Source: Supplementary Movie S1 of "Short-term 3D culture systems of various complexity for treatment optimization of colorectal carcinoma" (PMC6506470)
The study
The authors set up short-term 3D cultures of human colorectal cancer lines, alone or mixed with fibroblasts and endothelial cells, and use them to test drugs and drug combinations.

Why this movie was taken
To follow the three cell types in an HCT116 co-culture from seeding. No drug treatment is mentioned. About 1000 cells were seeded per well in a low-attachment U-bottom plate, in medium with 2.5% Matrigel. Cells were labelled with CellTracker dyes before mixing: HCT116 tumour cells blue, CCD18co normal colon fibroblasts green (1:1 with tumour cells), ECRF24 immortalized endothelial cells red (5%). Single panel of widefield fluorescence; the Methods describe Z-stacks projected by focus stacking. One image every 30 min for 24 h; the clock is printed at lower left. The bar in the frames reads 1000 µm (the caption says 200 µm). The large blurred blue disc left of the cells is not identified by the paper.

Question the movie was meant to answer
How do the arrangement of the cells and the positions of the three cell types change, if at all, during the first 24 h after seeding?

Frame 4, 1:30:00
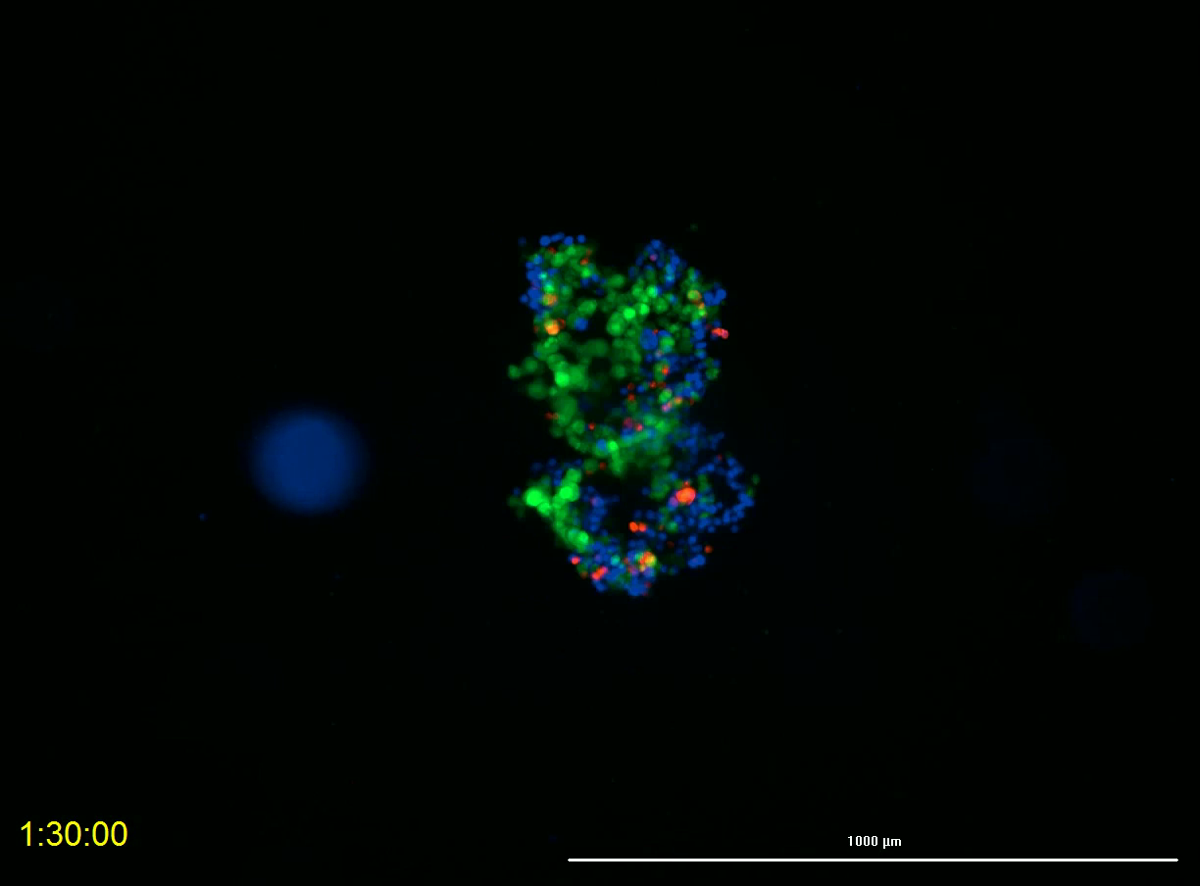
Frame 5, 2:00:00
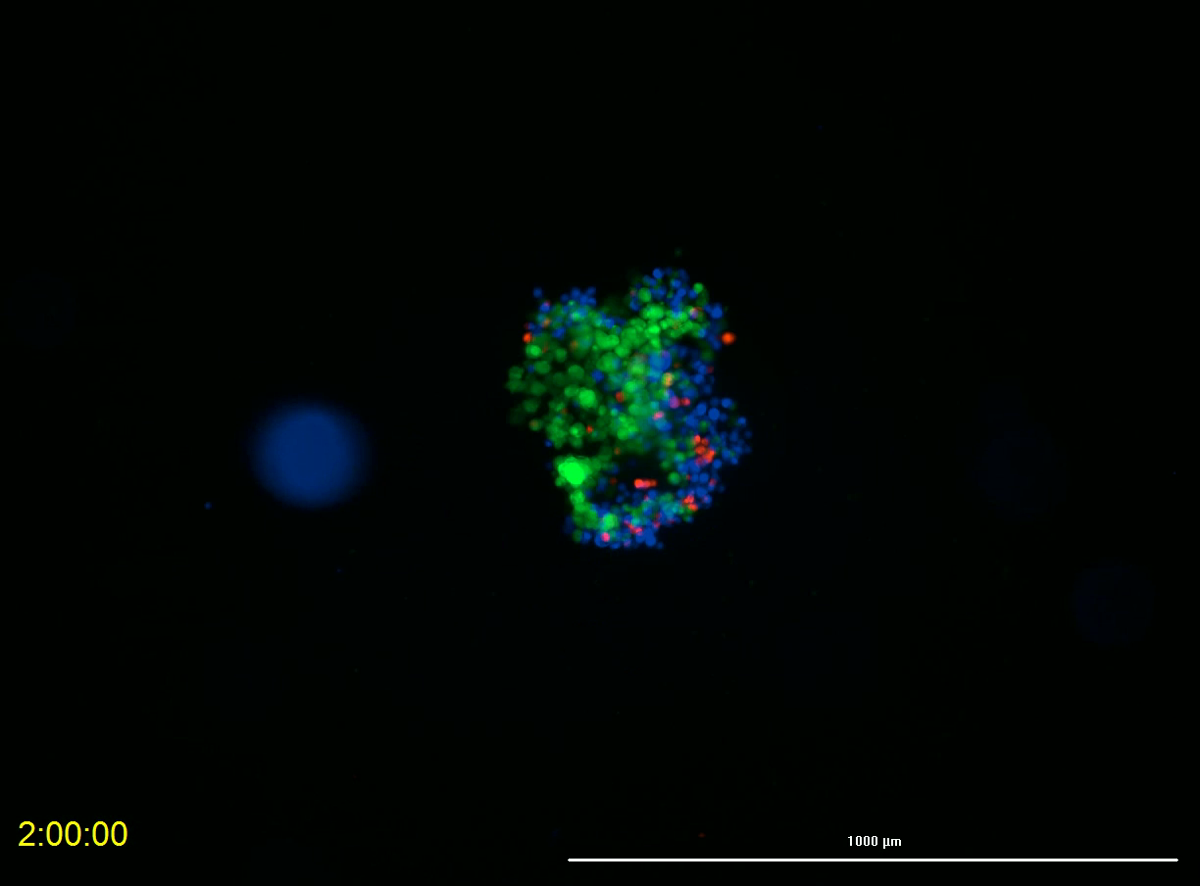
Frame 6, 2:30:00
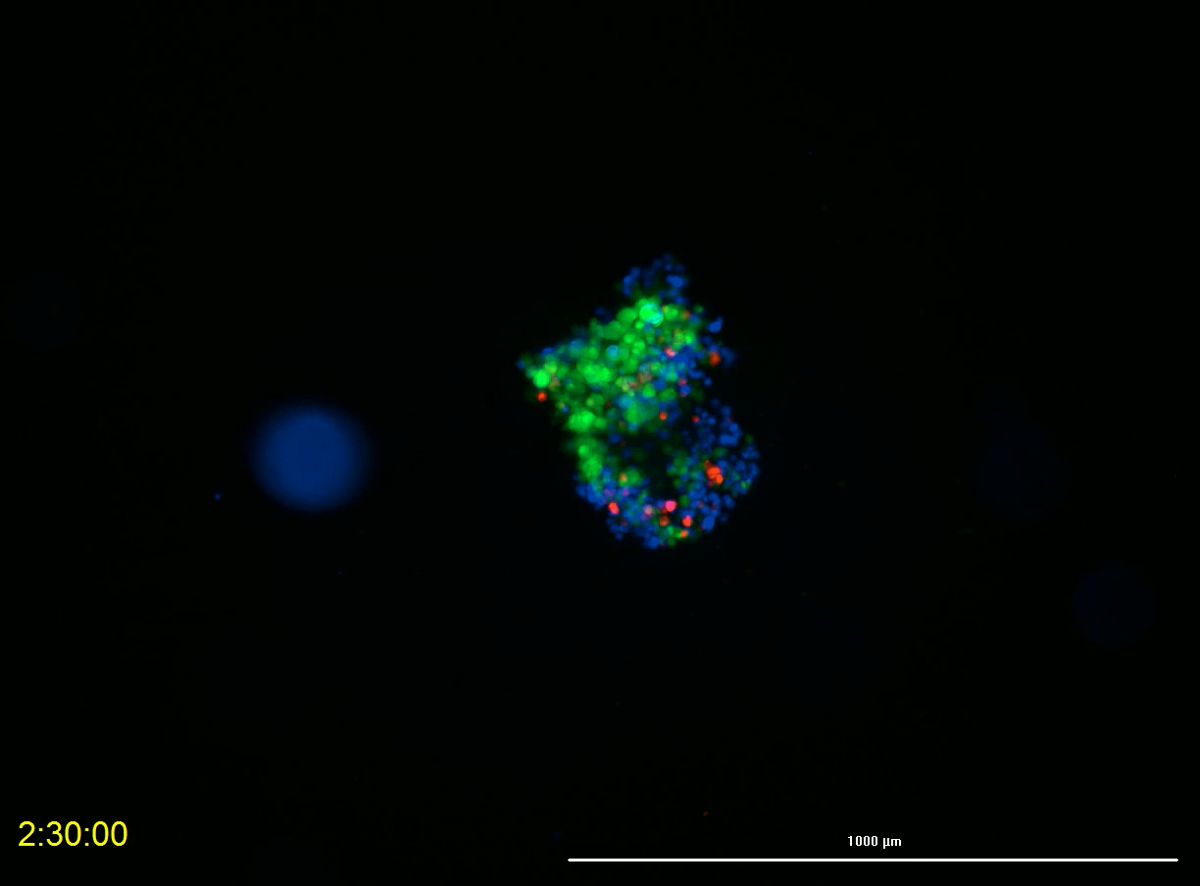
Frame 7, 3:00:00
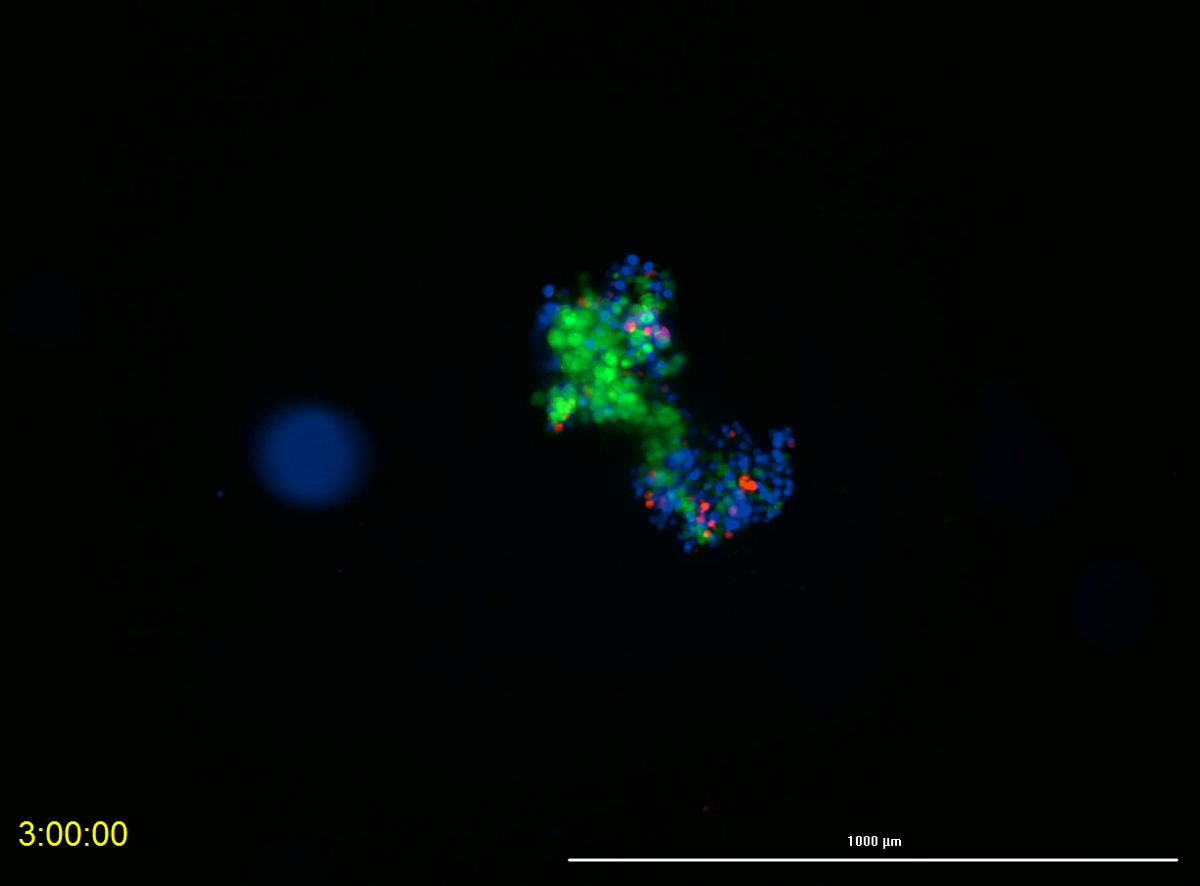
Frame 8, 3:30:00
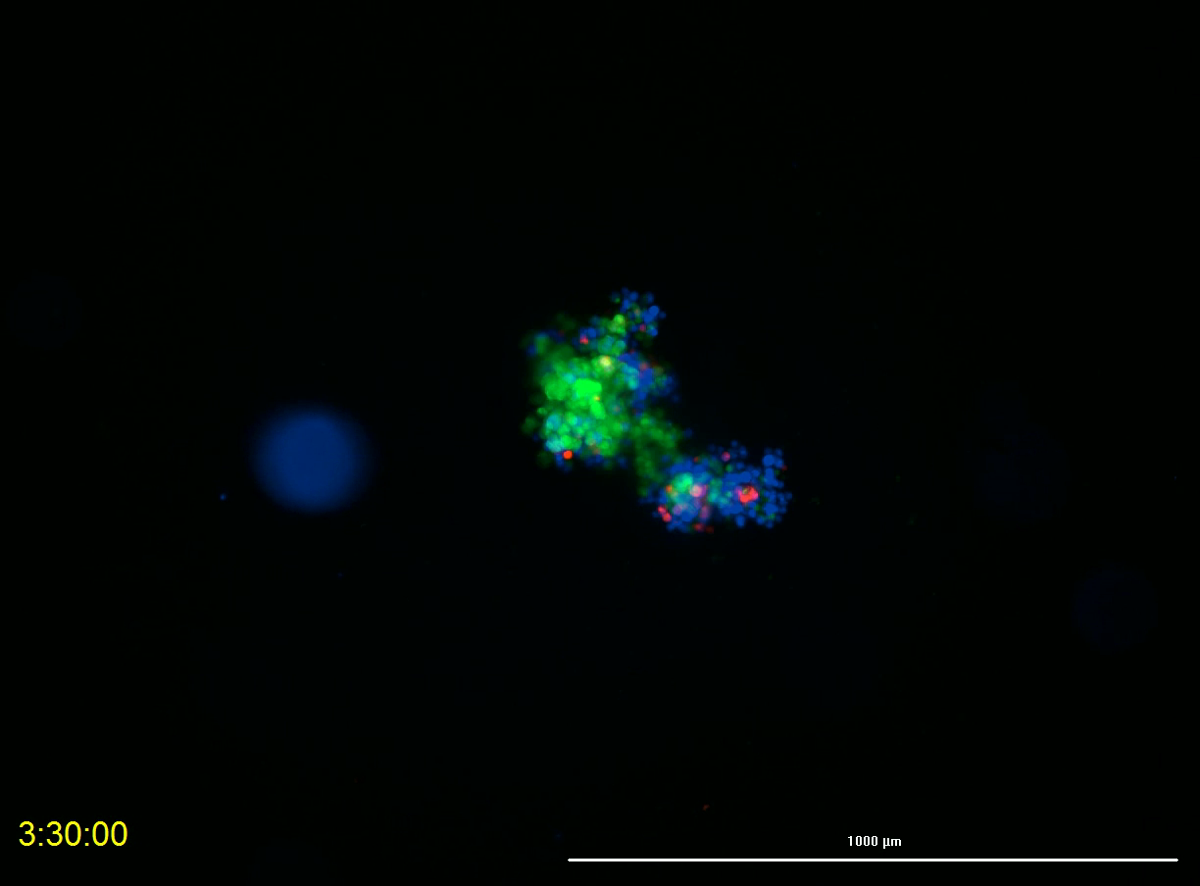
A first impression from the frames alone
The tumour-rich join opens while a narrow fibroblast bridge holds, then shortens and broadens. Seen: the ring around the lower hole opens through its tumour-rich side by 3:00. A fibroblast-labelled bridge about 60-80 µm wide stays continuous and widens to about 100 µm by 4:00 as the lobes approach again. Established: fibroblasts can generate strong actomyosin tension and add cohesion in co-culture. Inference: fibroblasts may act as the load-bearing cables of the early aggregate, with tumour-tumour contacts as the weak links. This is a single event. The bridge may have been thicker in depth, and flow or rotation may have opened the ring.

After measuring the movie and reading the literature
Cell ring opens once beside a fibroblast neck
In one well of bowel-cancer cells mixed with fibroblasts, a cell ring opened once on its cancer-cell side and stayed joined by a narrow fibroblast neck for about an hour and a half before closing up, but the movie does not show that fibroblasts are the stronger link.

The tests that would show fibroblasts carrying load (cutting or relaxing the neck, repeat HCT116 wells, depth imaging) cannot be run on this movie. What follows is one event in one well.

Within half an hour of seeding, the culture is a loose sheet with green fibroblasts inside and blue tumour cells round the rim. By 1:30 two tumour-tipped legs have met and enclose a hole, giving a ring with a fibroblast-rich left wall and tumour-rich bottom and right walls.

The first reader's observation holds. The hole is closed at 1:30 and 2:00, barely closed at 2:30, and gone at 3:00. The weakest way out at 2:30 leads to the upper right, where the wall is tumour-rich and thin. The remaining neck is 96-100% fibroblast-labelled for three frames, 61 to 80 µm wide, then 117 µm at 4:00 (40 to 81 µm at a stricter threshold). Lobe centres move from 209 to 271 µm apart, then approach. A modest registration fit suggests a hinge at the left join. By 5:00 only a quarter of the neck's visible pixels are fibroblast-dominated, by 6:00 almost none.

The strength reading cannot be decided. Several measurements go against it. At 2:00 the ring's weakest wall was on the fibroblast side, and the tumour-rich bottom wall, little thicker at its thinnest than the one that parted, survived. In the SW620 and DLD1 movies the narrowest balanced cut is fibroblast-majority in 24 of 24 frames although nothing opens there, so a fibroblast-rich middle is what the starting layout gives. One fact favours it: the single contact that parted was tumour-rich. Flow, turning and lost depth are not excluded.

The opening does not recur: 0 of 2 other movies, which are other cell lines.

The paper states that HCT116 and DLD1 co-cultures at day 2 are typically two growths joined mostly by fibroblasts and endothelial cells, shown in Fig. 3; Fig. 4D shows a round HCT116 co-culture at day 5. The hours-scale opening is not in what I read. Others report fibroblast-aided compaction with a stromal core and high CAF surface tension. I judge this a real but largely ordinary step of compaction; what is new is a single timed neck. The useful test is repeated HCT116 wells in 3D, scoring each break against wall thickness and cell type, then blocking myosin in fibroblasts alone.

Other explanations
1. Fibroblasts as load-bearing cables, tumour contacts as weak links (about 20%). For: 1 of 1 opening was tumour-rich and the surviving neck was 96-100% fibroblast-labelled at only 61-80 µm; CAFs top the surface-tension scale in PMC13684131 (other cells). Against: n=1; the tumour-rich bottom wall held; the fibroblast wall was weakest at 2:00; the opened wall was also thin. Cause untested.

2. Flow, handling or stage motion turned the aggregate and opened the ring (about 10%). For: lobes rotate and shift within 30 min. Against: the blurred disc stays put in the supplied sheets. Not excluded.

3. Projection: the ring wall was partly overlap at different depths in the focus-stacked image (about 5%, poorly bounded). For: the neck is dim and out of focus and the lower lobe changes outline between frames. Against: a continuous wall is visible at 1:30 and 2:00.

Display or threshold artefact: rejected; the ring is open at 3:00 at every threshold tried.

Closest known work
Nearest: PMC6506470 (source, opened): HCT116 and DLD1 lobes joined mostly by fibroblasts and endothelial cells at day 2. Same geometry; what is left as new is one transient ring opening at 2:30-3:00 h and the neck's width and label over time.
PMC12839793 (opened, passages): breast lines with fibroblasts and endothelial cells in low-attachment plates; homotypic clusters in the first hours, then compaction with a stromal core. Same process; no ring opening in the passages read.
PMC13684131 (opened, passages): CAFs have the highest surface tension; core or mixed placement depends on tumour EMT state. Premise only; no early necks in the passages read.
PMC4116160 (opened, passages): fibroblast alpha11 integrin makes fibroblast/A549 spheroids smaller and more compact.
PMC2912296 (opened, passages): cells in hanging drops coalesce, form sheets and rearrange into spheres.
PMC6056662 (opened, passages): HCT116/SW620 with fibroblasts, invasion; not aggregation.
PMC10805323, PMC8596109: abstracts only.

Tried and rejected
Erosion-based neck width was unstable once lobes merged; shortest chord used instead. Possibility that the left fibroblast join broke and left the lower-left spur at 3:00: registration does not favour it, but correlations are only 0.36-0.39 and the neck is 54 µm from the predicted place, so it is not closed. Ranking cell types by the weakest wall of every hole: at 0:30, 7 of 9 holes in S1 and 7 of 9 in S3 have a weakest wall at least 93% G>B, which goes against fibroblast strength on its face, but several holes share one saddle and the centre is fibroblast-rich, so I give it no weight. Narrowest cuts with a 12% area limit vary from 1 to 98% G>B across the movies. Matching each hole from frame to frame to score open or closed was not run: the cells move too far in 30 min. Six literature searches gave no report of this exact event in titles and abstracts.

